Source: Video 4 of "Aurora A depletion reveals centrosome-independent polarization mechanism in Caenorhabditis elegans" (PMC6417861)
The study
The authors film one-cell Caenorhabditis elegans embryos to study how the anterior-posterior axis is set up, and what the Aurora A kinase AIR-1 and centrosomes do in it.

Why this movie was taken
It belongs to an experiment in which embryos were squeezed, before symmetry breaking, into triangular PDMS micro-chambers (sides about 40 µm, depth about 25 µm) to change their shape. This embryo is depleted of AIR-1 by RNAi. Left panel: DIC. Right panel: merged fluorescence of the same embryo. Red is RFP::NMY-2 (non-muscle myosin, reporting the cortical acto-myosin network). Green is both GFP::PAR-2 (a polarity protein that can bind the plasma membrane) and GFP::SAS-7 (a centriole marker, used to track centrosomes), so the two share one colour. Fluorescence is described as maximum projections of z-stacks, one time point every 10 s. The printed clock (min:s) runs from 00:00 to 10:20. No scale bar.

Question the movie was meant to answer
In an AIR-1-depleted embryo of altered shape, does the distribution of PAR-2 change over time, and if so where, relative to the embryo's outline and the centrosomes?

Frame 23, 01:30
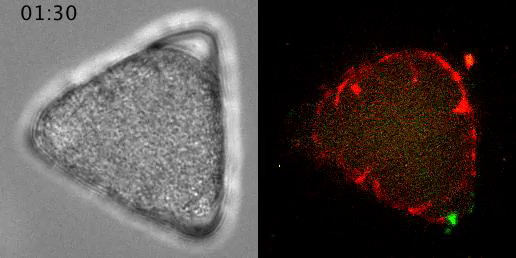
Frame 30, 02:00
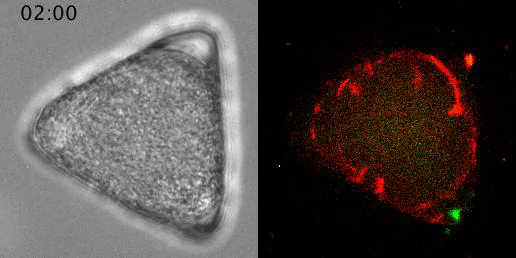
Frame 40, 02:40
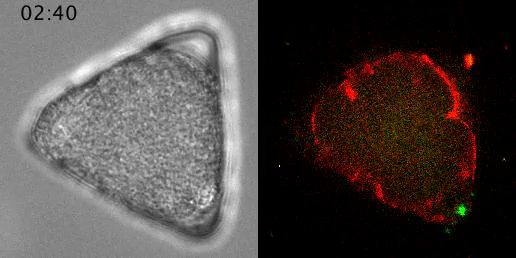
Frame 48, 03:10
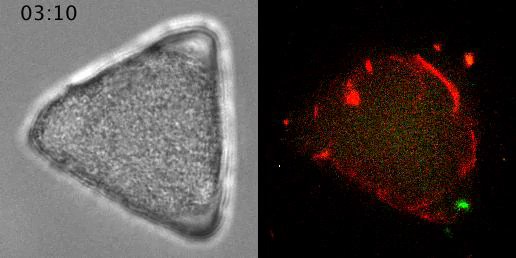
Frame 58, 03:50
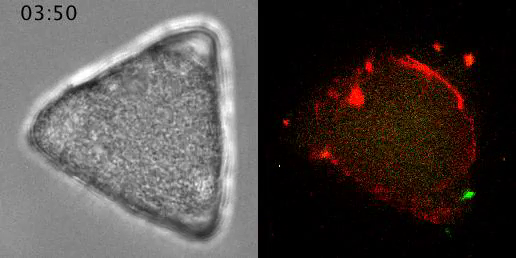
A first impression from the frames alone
PAR-2 loads onto nearly the same stretch of surface that earlier lay outside the NMY-2 cable. Seen: from about 01:30 to 05:10 a continuous NMY-2 cable spans the gap corner and ends at a notch on the flat side. It breaks up by 05:40 as a fainter outline farther out, touching the presumed polar body, becomes the visible edge. From 06:20-07:00 a GFP line appears on that outer edge and becomes a crescent. At 10:20 its weak flat-side extension ends close to where the notch had been, and its other end lies within the former span of the cable. Inference: this membrane may have been a bleb-like or detached surface with little actomyosin and few anterior PARs, which PAR-2 could enter once the cell refilled it. That predicts the site and extent of the domain from mechanical history, not from static corner curvature alone. The abrupt focal changes leave open that the cable and outer surface were at different depths throughout.

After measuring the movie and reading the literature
PAR-2 forms where a myosin cable retracted
In one squeezed worm embryo, a cable of motor protein drew inward across one corner and came back, and the polarity protein PAR-2 later built its domain within that stretch, but the other two corners also had inset myosin arcs and got no PAR-2.

First, the limits. The tests that would decide this (z-stacks, a membrane marker, an anterior PAR marker, more embryos) cannot be run on this file, and one available test goes against the idea: inset myosin arcs occur in 3 of 3 corners of this embryo, and PAR-2 in 1 of 3.

What is seen. Before polarising, the zygote's cortex contracts and folds. In the corner beside the presumed polar body, a myosin cable leaves the cell edge in the first minute, draws inward by about 30 pixels and returns by about 06:00. The path is smooth across two focus steps, so it is a real movement. The gap outside it is dim but well above background, so cell material lies beyond the cable in the projection. A fold, a bleb and overlapping depths cannot be told apart.

PAR-2 then forms a crescent on the outer edge. It lies within the former cable span but is shorter: about 52 of 76 degrees, with neither end matching closely, and the alignment of centres depends on the threshold chosen. Its flat-side end weakened over time. A faint green line can be seen on the outer edge from about 04:40, but it is not above cytoplasm until after 06:00 and first appears at a focus step, so its onset is unknown. Myosin foci return to this edge at about 06:20-08:20, before most of the PAR-2 rise on its upper part, which does not fit a lasting myosin-free patch.

Other movies. Video 3, a control, shows a similar cable and later PAR-2 in a gap corner, but next to a centrosome-driven domain. Video 5 is not testable. In Video 2, an oval AIR-1-depleted embryo, both poles gain PAR-2 with no spanning cable in the sampled frames.

The source paper reports that PAR-2 prefers curved corners and suggests polar-body invaginations as a source of curvature. Fig 3 and its supplement do not follow the cable. Ruffles made by myosin and actin bundles, and PAR recruitment to less dense cortex, are known. What remains new is a description from one embryo.

I favour a shared location: a contractile ingression and a PAR-2 domain both arising in the same corner (about 0.65). A causal role for the cable is untested and less likely (0.12-0.15).

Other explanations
(a) Mechanical history: retracted cortex leaves membrane poor in actomyosin and anterior PARs, which PAR-2 enters. For: nested overlap in one embryo; look-alike in Video 3. Against: 2 of 3 corners with arcs got no PAR-2; NMY-2 foci return to the edge before most PAR-2 rise; PAR-2 ends do not match cable ends; Video 2 poles. No membrane or PAR-6/PKC-3 marker. About 0.15.
(b) Depth overlap: cable and outer edge are different depths merged by projection. For: maximum projection, focus steps, gap signal a quarter to two-fifths of deep cytoplasm, outer line first seen at a focus step. Against: the cable meets the edge at start and end and moves smoothly between. Cannot be excluded without z-stacks and may coexist with the main reading. About 0.15 as the whole story.
(c) Polar-body cue alone. For: a polar-body-like spot sits on the domain; the authors suggest polar-body invaginations raise curvature. Against: the paper finds domains in triangles independent of polar bodies. About 0.05.

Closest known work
Nearest opened: PMC6417861 (passages, Fig 3 and supplement): same experiment; PAR-2 prefers curved corners and polar-body invaginations are offered as a curvature source. Left as new: only a description, in one embryo, of a cable excursion whose span contains the later domain.
PMC6584329 Reich et al. (passages): AIR-1 and PLK-1 limit responses to non-centrosomal cues, membrane curvature listed among them; no cable in passages seen.
PMC13630317 (passages): NMY-2 and actin bundles make ruffles; posterior PARs recruited to the less dense cortex; centrosome cue, normal shape.
PMC6053242 (passages): ruffles and shell constraint in a model of polarisation; no air-1(RNAi).
Not opened: PMC9799973 (abstract in search only); PMC7115938 (not in the open collection).

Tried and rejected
Needed but not possible here: z-stacks, a membrane marker, PAR-6/PKC-3, more embryos with cable ends scored, a chance level for the overlap. Not run: green intensity along the cable. A faint green arc lies on the lower cable at about 03:10-03:40 and a green spot coincides with red at the notch, so slight bleed-through or PAR-2 on the cable is not excluded; it cannot make the late crescent, which is green with little red.
Tried and dropped: corner curvature from a thresholded outline (distorted by polar body and debris), so I cannot say if this was the most curved corner; DIC texture of the gap (shell gap gives similar values). Focus artefact as the source of cable movement: rejected, path continuous across focus steps. Saturation: few pixels.

